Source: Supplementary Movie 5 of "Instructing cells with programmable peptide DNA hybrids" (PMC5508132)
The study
The authors attach peptides to alginate-coated glass through pairs of complementary DNA strands, so that a peptide signal can be displayed or taken away while cells are in culture, and test how cells respond.

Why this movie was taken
It follows live cells while the surface signal is changed. The cells are NIH-3T3 mouse embryonic fibroblasts on a surface carrying RGDS, a short peptide from fibronectin. Single panel, phase contrast, no fluorescent marker, 20x lens. The label at top left gives the state of the surface: ON means RGDS is displayed; OFF means it has been removed, in the paper's main system by adding a soluble DNA strand that pairs with the peptide-carrying strand and pulls it off the surface. The printed clock, apparently hours:minutes, runs from 00:20 to 06:43. The caption says one image every 2 min, but about 370 frames over this clock suggests nearer 1 min per frame. Scale bar 10 µm.

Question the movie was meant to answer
Do the shape, area and attachment of the same fibroblasts depend on whether RGDS is displayed on the surface, and if so, how quickly do they change?

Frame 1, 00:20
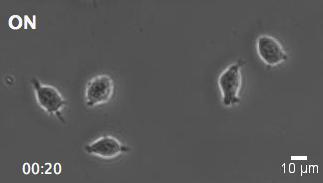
Each fibroblast here is testing whether the surface gives its integrins something to hold. RGDS carries the RGD motif of fibronectin, which integrins such as α5β1 and αvβ3 are known to bind. Bound integrins cluster and recruit talin and vinculin, which couple them to actin. Actin polymerisation then pushes the edge outward, while myosin II pulls back against the anchored sites. RGDS is not the only possible foothold: in this study's companion movies, fibroblasts on alginate alone also attach and spread, only later, being still round at about 1 h 10 min and mostly spread by 2.5 h, whereas some on RGDS are spread at 30 min. The peptide should therefore speed and strengthen adhesion, on top of whatever serum or secreted fibronectin provides. Removing it asks how far a spread shape depends on continuous ligand, and how fast contractility wins once it is gone.

With RGDS displayed at 00:20, the five fibroblasts are in an early or weak stage of spreading. Their bodies are only about 15–20 µm wide and still thick, as the bright phase halo around them indicates. Most have put out short, thin, dark processes, often at opposite poles, which gives two or three of them a spindle shape; these tips are probably where adhesion is concentrated. One cell remains nearly round with a single small foot. No broad, flat lamella is evident, so the cells have probably engaged the peptide but have not yet spread fully.

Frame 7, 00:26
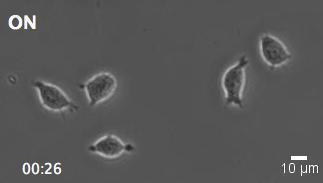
The fibroblasts are using their protrusions to probe the RGDS surface, keeping some contacts and giving up others, without yet spreading their bodies. The spindle cell in the right-hand pair shows the cycle best: its upper process lengthens by a few micrometres in about two minutes as a thin spike, then shortens slightly and broadens into a small dark fan, while its opposite end regrows into a forked foot. A likely sequence is actin-driven extension, integrin capture of ligand at the tip, then local branched-actin growth, though adhesions themselves cannot be seen here.

The nearly round cell puts out a new side process around 00:23, which thickens by 00:26 as its body becomes more angular. The cell beside it loses prominence in one lower process and grows another toward this neighbour, so polarity is still being revised. The bottom spindle keeps both poles, and the uppermost cell barely changes. Bright-edged, compact bodies suggest contractility still limits flattening.

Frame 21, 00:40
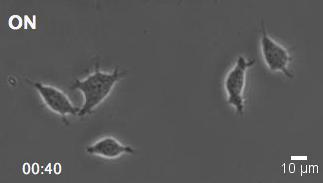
The fibroblasts are moving from probing to spreading on RGDS, though not in step. The formerly near-round cell advances most: it extends a lower process and a thin spike at the opposite corner by 00:31, and both then thicken as its body is drawn out from about 22 to 35 µm. Its halo weakens, especially along the upper margin, indicating a thinner body. Its edges bow inward between pointed corners, the shape expected when actomyosin tension pulls between discrete adhesions. More spikes along the upper margin by 00:40 suggest it is adding anchorage sites. Probably, engaged integrins now support enough actin-driven protrusion to outpace contraction.

Its lower tip meets or nearly meets its neighbour by 00:38–00:40, without visible recoil. The uppermost cell, static earlier, grows opposing processes. The bottom spindle sends up a spike at 00:31 but loses it by 00:33 and stays compact, perhaps because that contact failed to stabilise.

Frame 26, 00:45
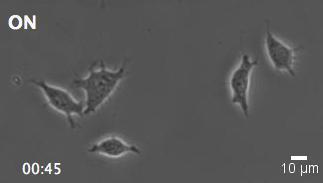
The fibroblasts are mostly adding and consolidating anchorage points on RGDS, with little further gain in body area over these five minutes. The uppermost cell develops a row of fine spikes along one flank, clearest from 00:43, while keeping its two polar processes. These are probably filopodia, bundled-actin probes that sample for ligand, or retraction fibres left as the edge withdraws; that flank does not obviously retreat, which favours probing.

Its spindle neighbour keeps a forked upper end and remodels the lower one, which shortens slightly, then splits into a side foot and a tapering process that lengthens by 00:45. The most spread cell's long upper spikes become shorter and thicker, perhaps as branched actin fills in around their bases. It stays against its neighbour, which lengthens its lower side process by about 3 µm. The bottom spindle remains compact, its poles only fluctuating. All cells shift together with nearby debris, so this displacement is not migration.

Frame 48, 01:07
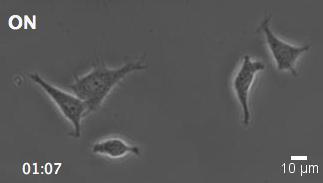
The fibroblasts on RGDS are turning scattered probes into a few dominant arms, and four of the five become more clearly polarised. The uppermost cell supports the probing reading: its row of spikes gives way to one main side arm by 00:52, which lasts to 01:07 while the margins beside it bow inward. Probably the spike that gained the firmest integrin anchorage was reinforced with actin while the others were withdrawn. The most spread cell extends its upper corner by about 13 µm, ending in a ragged tip, and its halo fades further as it flattens.

Its neighbour resolves a forked lower foot into one process by 00:52 and stretches from about 38 to 47 µm. The gap between these two closes by about 01:00, leaving them abutting or slightly overlapping; junctions cannot be judged here. The tall spindle cell loses its side foot, keeping a tapered tail and a broader upper end. The bottom cell stays thick and blunts one pole, so ligand display alone does not ensure spreading.

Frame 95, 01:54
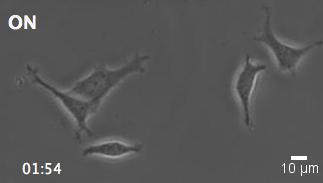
The fibroblasts are now extending along a few established axes, and the slow bottom cell has joined in. It lengthens from about 28 to 36 µm while its body narrows slightly, mostly after 01:30, when the blunt pole sharpens, briefly splits and then pushes outward. Its bright halo persists, so this is elongation more than flattening. The earlier note took its compactness too far: this cell was partly delayed, perhaps while its polar adhesions matured enough to bear traction.

The uppermost cell lengthens its upper process and side arm while its lower foot fades to a small remnant, and the margin between the arms bows inward, consistent with actomyosin tension between firm anchors. The most spread cell loses its upper spikes by about 01:30, leaving a smoother edge and a broader, forked leading tip; protrusion is probably concentrating there. Its neighbour thins its upper arm and grows a second lower foot, so even polarised cells keep sampling RGDS. The tall spindle cell barely changes.

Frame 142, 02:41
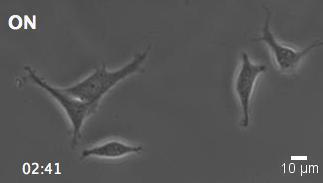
The fibroblasts have reached a dynamic balance on RGDS, replacing individual anchors while largely keeping their extended shapes. The most spread cell resolves its forked leading tip into one tapered arm by about 02:18, then sends out a fine spike. Its neighbour lengthens one prong of its lower foot, keeps both until 02:25, and loses the other by 02:33. Probably the losing adhesion disassembled or was pulled free, leaving tension focused on the survivor. A bright band between these two cells sharpens, perhaps where one margin thickens or rides over the other; it does not establish a junction.

The uppermost cell partly contracts: its lower foot disappears, its arms thin, and its body becomes more compact with a stronger halo, especially after 02:25. Losing that foot probably let myosin draw the body in while the other anchors held. Local retraction therefore occurs with ligand present, an important baseline for judging OFF. The tall spindle and bottom cell remain similar apart from small tip changes.

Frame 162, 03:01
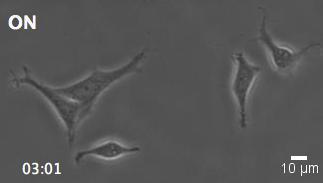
The fibroblasts hold their overall extension on RGDS while redirecting protrusion at their ends. The bottom cell shows this most clearly: its pole nearest the pair sends out a short downward spike at about 02:54, which thickens by 02:58 and becomes a longer, bent foot by 03:01. Its body draws into a shorter central bulge with slender arms and a persistent halo, so it is repositioning an anchor rather than flattening. Probably integrin contacts at the new tip were reinforced while myosin tension pulled the body in.

The neighbour of the most spread cell branches its far upper tip, and one prong reaches a small particle resting on the surface, bridging to it between about 02:44 and 02:58; a cell will often hold such a particle if adhesive protein coats it. Its lower foot repeatedly thins, shortens and re-extends without net gain. The most spread cell loses its upper-margin spike and extends a thin margin down beside this neighbour; the bright band between them narrows but remains, suggesting adjustment of overlap or edge thickness. The tall spindle cell broadens its upper end, whereas the uppermost cell stays compact between two thin arms, so its partial contraction has not reversed.

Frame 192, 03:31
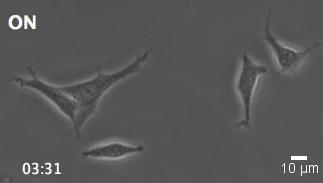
The fibroblasts are still exchanging anchors on RGDS, and the bottom cell shows how abruptly a loaded contact can give way. It keeps its bent foot and bulging body until 03:21; by 03:26 the foot lies in line with the opposite arm, and the bulge has spread into a smooth spindle of nearly the same overall length. Probably the bent tip lost its hold, tension pulled it straight and it re-anchored, so the foot I described as reinforced was temporary.

The most spread cell pushes its thin margin down beside its neighbour, reaching near the shared lower tip by 03:31, while the neighbour's own foot shortens by about 5 µm. Lamellar protrusion may be replacing that contact, though overlap hides which cell owns the tip. The neighbour meanwhile thickens its far arm right up to the surface particle, which becomes its main far anchor with a short side prong beside it. A small upper-margin spike returns on the spread cell.

The tall spindle cell narrows its upper end, enlarges a side foot and splits its lower foot by 03:31. The uppermost cell keeps both arms, with little net change.

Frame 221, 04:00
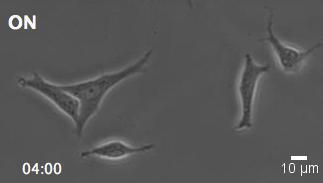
The fibroblasts are still swapping anchors on RGDS, and the most spread cell has now largely taken over the lower corner it shared with its neighbour. Its thin margin fills in down to that tip by about 03:41–03:46, giving it a broad triangular shape. The bright band lengthens down along the neighbour's rounded lower end, so the two bodies look distinct there. This supports the earlier suggestion that lamellar protrusion replaced the neighbour's foot, though hidden overlap remains possible. The spread cell's upper spike is gone by 04:00, as protrusion or tension shifts to its three corners.

The bottom cell stays a smooth spindle until 03:50, then sends its pole away from the pair outward by about 6 µm as a thin arm, while its body bulges again with a stronger halo. Probably new actin-driven extension draws the pole out while cortical tension keeps the body thick. The tall spindle cell thickens its tail and merges its split foot into a broader base, whereas the uppermost cell barely changes.

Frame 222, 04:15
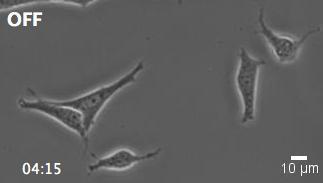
The fibroblasts have not rounded up at the first OFF view, so removing RGDS does not collapse their spread shape at once. The switch falls somewhere in this 15-minute gap, and the field is turned by about 7°, probably from handling to add the displacing strand, so changes in cell direction should not be read as migration. The shift also brings the long, smooth margin of a sixth, partly visible fibroblast into the field.

Early loss of grip is possible at the most spread cell's edges. Its long arm is about 4 µm shorter, and the broad lower corner it shares with its neighbour has drawn up into a thin strand, perhaps a retraction fibre still held at its tip. The tall spindle cell loses the flared prong of its lower foot, but its length hardly changes. Similar local retractions occurred during ON.

The bottom cell even gains a side spike, and the uppermost cell keeps both arms. Remaining RGDS, slow adhesion turnover, or grip on alginate itself and on protein adsorbed or deposited there could sustain these shapes; fibroblasts in this study's alginate-only movies stay spread for hours without the peptide.

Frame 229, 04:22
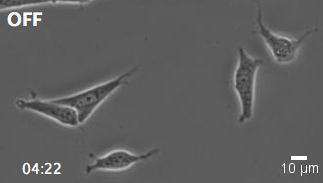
The most spread fibroblast and its neighbour are losing their shared lower foothold, and together they give up about 12% of their outlined area in seven minutes, a steeper fall than any of theirs over the same span during ON. Between 04:16 and 04:18 their bodies draw up by roughly 6–8 µm, leaving a thin strand that shortens and is almost gone by 04:20. This supports calling it a retraction fibre. With RGDS removed, integrins there probably cannot replace bonds as they break, so existing myosin tension pulls the edge in.

The spread cell's long arm gives way differently: its thick part withdraws about 15 µm towards the body, nearly all by 04:20, while a fine thread still reaches almost to the old tip, suggesting that a small terminal contact survives. The neighbour keeps its far end fixed at the surface particle, but its small side prong breaks into a dark knob and shortens.

The bottom cell's side spike shrinks to a small knob, but its main arms hold. The uppermost and tall spindle cells change little. Detachment is therefore local and uneven, and losses of single contacts also occurred during ON.

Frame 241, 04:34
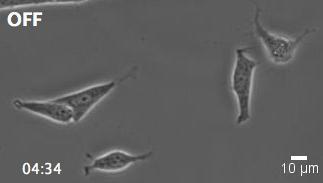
The most spread fibroblast now retracts much more slowly, as if the anchors that failed easily are already gone. The thick part of its arm withdraws only about 2 µm in these twelve minutes, while a fine thread still reaches close to the old tip. This is what a retraction fibre looks like: the thick arm pulled back as adhesions along it failed, while a small terminal contact keeps the membrane tethered. The spread cell and its neighbour still lose outlined area, by roughly 13%, as their bodies narrow. The neighbour withdraws its small side prong completely but stays fixed at the surface particle, so contacts within one cell fail at different times.

The tall spindle cell still remodels actively under OFF. Its lower foot flares into a fork around 04:26–04:28, then narrows again without net shortening, and by 04:34 a thin line runs from its upper tip toward the uppermost cell, either a filopodium or a retraction fibre. The uppermost and bottom cells barely change. Actin dynamics therefore continue, and residual ligand, deposited matrix or alginate itself may still support these anchors.

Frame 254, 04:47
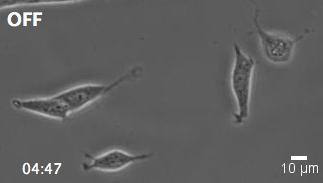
The most spread fibroblast has lost its last broad corner under OFF. The corner beside its neighbour holds until about 04:44, then retracts by roughly 5 µm within about a minute, turning a triangular body into a spindle. A slow weakening that ends in sudden release is what you would expect if integrin bonds fail without replacement until the few remaining can no longer resist myosin tension. The neighbour keeps a small point there, so that anchor was not shared equally.

The spread cell's thick arm withdraws another 8 µm or so, steadily from 04:34, but its thread still reaches the old tip, which at 04:47 swells into a small pale ring, perhaps membrane rounding up or ruffling over a small contact.

The uppermost cell now joins in: one arm thins to a beaded thread and its body becomes blunter. The tall spindle cell loses its thin line, sharpens its upper end and re-forks its foot, while the bottom cell largely holds. Retraction is spreading, still cell by cell.

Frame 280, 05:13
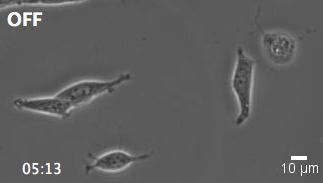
The uppermost fibroblast is the first to lose its spread shape altogether under OFF. Its side arm is reduced to a few beads by about 04:54, its upper arm thins later, and by 05:13 the body is a nearly round disc about 20 µm wide. Faint threads still mark the old arms, so the cell probably rounded as cortical tension overcame its last contacts. In HeLa cells, partial loss of adhesion itself triggers cortical contractility that strips further adhesions (PMC10165398), and a similar feedback could act here. This cell had already partly contracted during ON, which may have left it fewest anchors to lose.

The other cells still protrude. Dense cytoplasm fills the most spread cell's thread by 04:51, so that thread was not simply a passive remnant; the thickened arm then shortens by about 5 µm, mainly after 05:09. Small knobs and spikes come and go along that cell's lower margin near the arm base from about 05:01. At the pair's lower corner, a spike grows to roughly 6 µm by 05:04 but is nearly gone by 05:13. Actin can still push, but new contacts may not hold without RGDS, although similar spikes failed during ON. The tall spindle cell merges its forked foot; the bottom cell keeps its arms.

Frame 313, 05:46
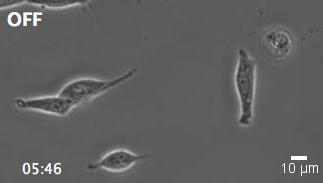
The uppermost fibroblast moves from rounded to nearly spherical, as a cell does when cortical tension is no longer opposed by adhesion. Its disc shrinks from about 20 to 18 µm, mostly by 05:35, and rings form around it, probably because the body has risen out of focus. Its old arms break up into scattered dots, likely membrane left on the surface. Yet it shifts only a few micrometres, so some weak contact probably remains.

The long arm of the pair recovers: by 05:16–05:17 its tip is back where it was before the last shortening, often forked, and it then pulls back and re-extends again. Active protrusion therefore continues under OFF. The arm now runs as a distinct dark line along the lower margin of the most spread cell toward the neighbour, so the neighbour may have grown along the old track; ownership is unclear. The spread cell's body bulges beside it. Small spikes at the pair's lower corner do not last.

The bottom cell's side spike is gone by 05:24, leaving two thinning arms. The tall spindle cell forks, extends and broadens its foot with little net length change, and the sixth, partly visible cell puts out short spikes from about 05:33. Losing RGDS has not uniformly released these cells.

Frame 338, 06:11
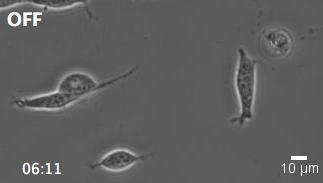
The most spread fibroblast is now rounding into a dome beside its neighbour, as expected when cortical tension outweighs the remaining adhesion. Its body shortens from about 30 to 23 µm, mostly after 05:58, while its free margin bulges up and its halo strengthens. The long arm thins yet keeps its far tip. By 06:07–06:11 a bright edge separates the dome from this arm, which looks continuous with the neighbour's lower margin. This favours the arm now belonging largely to the neighbour, although overlap hides the join and it began as the spread cell's own arm.

The pair's lower corner sends out a short spike at 05:50–05:54, loses it, and is smooth at 06:11. The tall spindle cell still protrudes, adding a side prong of about 5 µm at its foot, and the sixth, partly visible cell extends a thin process downward from its margin. The bottom cell's arms keep shortening slightly while its body stays plump, and the rounded cell stays in place, probably still weakly tethered.

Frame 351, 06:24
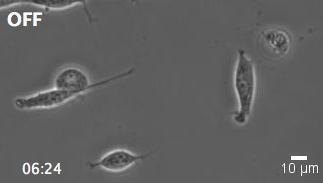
The most spread fibroblast becomes the second cell to lose its spread shape under OFF, as cortical tension pulls its dome into a nearly round body. Its width falls steadily from about 24 to 20 µm and its base narrows against the neighbour, so little adhesion probably still opposes that tension. The long arm thins but keeps its length and runs past the dome into the neighbour's margin. This favours a neighbour's process, although a retraction fibre from the rounding cell remains possible.

A small spike returns at the pair's lower corner at 06:13, is reduced to a dot by 06:18, and disappears by 06:20. Actin can apparently still push, but the contact does not last. At its far end the neighbour withdraws fine processes around the surface particle but stays fixed there.

The tall spindle cell loses its side prong, briefly regrows a smaller one, and ends with a compact foot and smoother upper shoulder, while keeping nearly all its length. The sixth, partly visible cell keeps its single thin process, about 10 µm long. The bottom and already rounded cells barely change, so release remains staggered.

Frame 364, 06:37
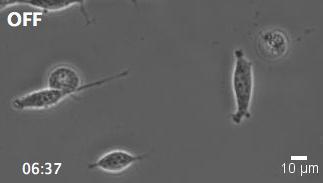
The second rounded fibroblast has almost finished rounding and is now losing its hold on its neighbour. Its width barely changes, staying near 19 µm, but its outline becomes more circular and it shifts about 3 µm along the neighbour relative to the other cells. Cortical tension probably now dominates, leaving a narrow contact with the neighbour or the surface that lets it slide or roll.

The neighbour's body shortens and tapers beneath the round cell into the long arm, which thins and loses perhaps 2 µm. This strengthens the view that the arm belongs to the neighbour, now a spindle held mainly at its two ends, one of them on the surface particle. A short, fine strand beside the base of the arm persists for most of the interval and fades by 06:37; it may be a retraction fibre left as the body draws back.

The tall spindle cell pushes out a shoulder spike by 06:33, withdraws it, and re-forks its foot by 06:37 without shortening. More than two hours after OFF its anchors still hold, perhaps on deposited matrix, residual RGDS or the alginate surface itself.

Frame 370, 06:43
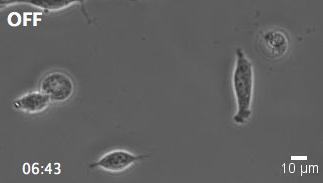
The neighbour of the rounded cell abruptly loses one of its two end anchors, the fastest release so far under OFF. The dense tip of its long arm first slips inward by about 4 µm between 06:37 and 06:39, then the whole arm vanishes by 06:40 as its body shortens from roughly 35 to 24 µm; slower shortening to about 22 µm follows. The opposite end, fixed at the surface particle, stays put, so that last anchor may be a hold on the particle rather than on the RGDS surface. Such recoil suggests the arm was under tension as its contacts slipped and then failed together, with elastic recoil first and myosin contraction perhaps continuing afterward. The coupled collapse strongly supports the arm belonging to this neighbour. The round cell shifts about 6 µm with it yet stays attached, so cell–cell contact may now hold it more than the surface does.

The tall spindle cell merges its forked foot, briefly extends a side prong at 06:42 and keeps its length; the bottom cell stays a plump spindle with thin arms, and the sixth cell keeps its margin and process. Some 2.5 hours after OFF, gradual weakening and sudden release have therefore reached three of the five whole cells. Residual ligand, deposited matrix or alginate itself could explain the holdouts.

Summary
Fibroblasts spread when integrins bind ligand, anchor actin and let protrusion outpace myosin contraction. With RGDS displayed, five compact cells at 00:20 probed with short spikes, kept some as arms, and by 01:54 were elongated or many-armed. Until 04:00 they mostly held these shapes while swapping anchors; the uppermost cell partly contracted around 02:25, so retraction also occurs with ligand present.

RGDS was removed between 04:00 and 04:15, and the cells were still extended at 04:15. The pair then lost about 28% of its outlined area by 04:47: a shared foothold retracted at 04:16–04:18, the most spread cell's thick arm withdrew about 15 µm by 04:20, and its last broad corner went at 04:45. The uppermost cell was round by 05:13, and the most spread cell rounded between about 05:58 and 06:37. Its neighbour, held at its far end on a surface particle, recoiled at 06:39–06:40. The bottom cell slowly shortened from about 46 to 38 µm; the tall spindle kept its length. Probably, bonds lost without replacement left fewer anchors against existing tension, although adhesions and force were not imaged.

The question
Partly. The same cells were compact at 00:20, extended at 01:54 and 04:15, and two were round with a third shortened by 06:43, so shape and attachment broadly follow RGDS display. The pair made most of its early area gain within about 30 minutes; the slowest cell took about 1.5 hours. After removal, local retraction appeared within minutes of the first OFF view, the first rounding took about an hour, and the response was incomplete after 2.5 hours. No cell was seen to float away. The study's ON-only movies support a ligand effect: in the views compared, cells on constant RGDS went on spreading for up to 11 hours. But its alginate-only movies show cells spreading later and staying spread for nearly six hours, so lack of RGDS alone does not force rounding. Five whole cells and one partly seen, an unseen switch, no control for handling or for the added strand, and no return to ON limit the causal claim.

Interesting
First, release was strikingly uneven: the tall spindle cell kept its length while remodelling its foot. Grip on alginate or adsorbed protein, deposited fibronectin, residual RGDS or lower contractility could explain this. The unevenness is clear, its cause unknown. Fibronectin staining, labelled peptide, serum-free culture and fibronectin-deficient cells would separate these.

Second, cells kept protruding under OFF: the pair's long arm repeatedly re-extended after 05:13 and the sixth cell grew a process of about 10 µm, yet spikes at the pair's lower corner repeatedly vanished. RGDS loss may impair adhesion maturation more than actin assembly. I am moderately sure of the pattern, less of the mechanism, since spikes also failed during ON. Compare spike lifetimes between states with labelled paxillin and actin.

Third, a thinning arm slipped about 4 µm and then recoiled within about a minute at 06:40, suggesting load sharing followed by cooperative adhesion failure. In HeLa cells, partial adhesion loss raises cortical contractility, which removes more adhesions (PMC10165398), a feedback that could make release abrupt. The recoil is clear; its cause is a guess. Traction-force imaging with labelled vinculin, with and without blebbistatin, could test whether rising load per adhesion precedes release.

